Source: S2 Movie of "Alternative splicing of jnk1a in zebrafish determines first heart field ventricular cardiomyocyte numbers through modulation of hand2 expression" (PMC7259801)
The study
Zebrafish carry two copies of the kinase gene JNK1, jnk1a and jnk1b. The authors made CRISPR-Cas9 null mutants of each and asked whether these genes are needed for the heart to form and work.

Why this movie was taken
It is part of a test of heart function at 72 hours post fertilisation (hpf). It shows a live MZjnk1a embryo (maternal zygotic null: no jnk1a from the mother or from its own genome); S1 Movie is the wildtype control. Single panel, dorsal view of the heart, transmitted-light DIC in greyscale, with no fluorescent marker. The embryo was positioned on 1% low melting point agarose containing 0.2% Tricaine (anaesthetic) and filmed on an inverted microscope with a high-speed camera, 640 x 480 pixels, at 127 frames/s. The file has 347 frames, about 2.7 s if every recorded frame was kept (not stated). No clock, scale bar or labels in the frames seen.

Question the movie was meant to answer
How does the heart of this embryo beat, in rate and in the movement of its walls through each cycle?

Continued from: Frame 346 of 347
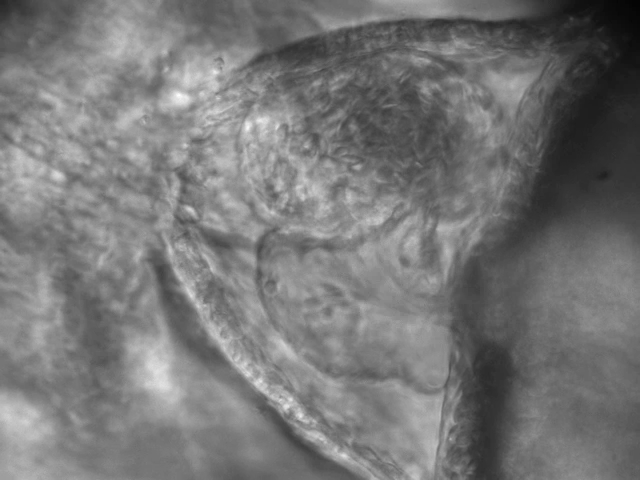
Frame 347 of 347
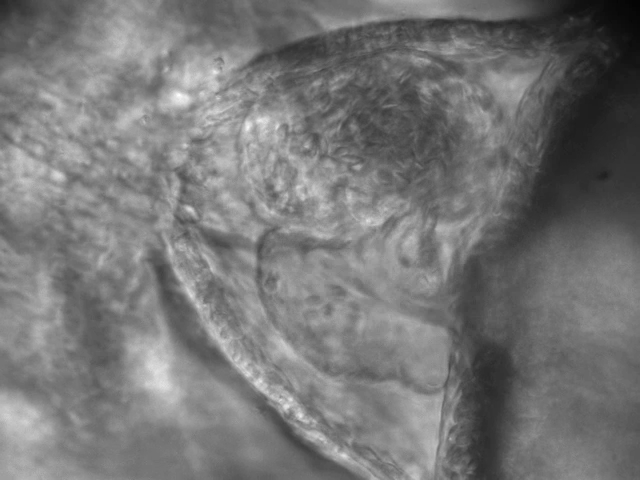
The atrium is at or very near the end of systole, and in this last step of about 8 ms its free wall and far end show almost no further movement. That near standstill fits muscle that has stopped shortening, with refilling not yet visible: the few red cells in mid-atrium keep their places, and no inflow streaks appear at the inlet. The small round body remains at the free wall and the dark body beside the canal, as expected for attached tissue.

A slanting boundary between the inlet and mid-atrium becomes sharper, with a clear, cell-poor zone on its far-end side. It may be a fold of contracted wall, or the edge of moving blood; one frame cannot tell which. The ventricle stays full in outline with no sign of systole.

The film therefore ends at the atrium-to-ventricle handover, and regularity rests on only two complete intervals between atrial contractions.

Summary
The heart moves blood from the venous inlet through a thin-walled atrium and across the canal into the ventricle, then toward the outflow. In zebrafish generally, inlet pacemaker cells trigger each beat (PMC3473062). The file skips frames, so seconds below count about 37 missing frames at 127 frames/s and are approximate.

The atrium starts small, just after systole. It fills fast over about 0.1–0.2 s as streaked red cells enter beside the yolk. Meanwhile the ventricle contracts (frames 13–56, 130–168 and 241–290): its blood and canal-side wall move headward, red cells at its head end stream toward the presumed outflow tract, and a fluid gap opens beside it. As it relaxes, slow venous inflow resumes and red cells drift through the resting atrium toward the canal, so the ventricle first fills passively. Atrial systole then adds a final push (from frames 94, 200 and 324). The wall beside the inlet pulls in first, then the far end, then the free wall, over about 80 ms, and the ventricle's gap closes. A short pause precedes the next ventricular contraction. The clip ends with the third atrial systole complete or nearly so.

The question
The movie largely answers this. The heart beats regularly at about 60 beats per minute: atrial and ventricular intervals are 0.98–1.04 s. Recorded frames alone give unequal intervals and about 61–72 per minute at the atrial inlet, which is too fast because frames are missing. Every atrial systole seen is linked to one ventricular systole, which starts about 0.35 s after the inlet wall moves; the third is cut off by the end of the clip.

Atrial systole takes about 0.24 s and ventricular systole about 0.35–0.39 s, leaving about 0.65 s of ventricular diastole. Wall motion is clear in the atrium and partly shown in the ventricle, where ejection is read from red-cell streaming and the opening gap; volumes cannot be measured.

In the wildtype control movie, measured the same way, the heart cycles in about 0.65–0.74 s (roughly 80–90 per minute), with ventricular systole of similar length and diastole of only about 0.27–0.35 s. The mutant's slower rate therefore lies in diastole. Both are slower than the 147 per minute reported for unanaesthetised 3-day embryos at 22°C (PMC2291041), so shared conditions such as Tricaine may slow both. With one embryo each, the difference cannot be assigned to jnk1a loss.

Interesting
1. The atrial corner beside the inlet contracts first, then bulges outward while the free wall still moves inward, in all three systoles (frames 105–115, 215–224, 335–345). Inlet muscle may relax first, or pressure may push it out. Confidence is high for the movement and low for the cause. Simultaneous voltage or calcium imaging with wall tracking would separate these.

2. Blood beside the canal shifts briefly away from the ventricle at the end of each ventricular systole (about frames 46–56, 158–165, 278–285). Slight regurgitation is possible, since reversing flow at the canal is prominent on days 2 and 3 (PMC2773122), but recoil of the canal is too. Confidence is moderate for the shift and low for the cause. Red-cell tracking with an endocardial reporter would tell.

3. A clear, cell-poor rim separates packed red cells from the far-end wall in diastole (frames 200, 287). It could be plasma outside the inflow path, sloping wall or cardiac jelly. Endothelial and red-cell reporters, with a hyaluronan sensor, would locate the lumen edge.

4. Small bodies at the free wall and canal return at the same phase while blood moves past (frames 110, 221–236, 336–347). They are probably endocardial or muscle cells; the canal body may belong to cushion or valve tissue. Confidence is moderate, because tissue moves through focus. Fast light-sheet imaging of endocardial and myocardial reporters would identify them.

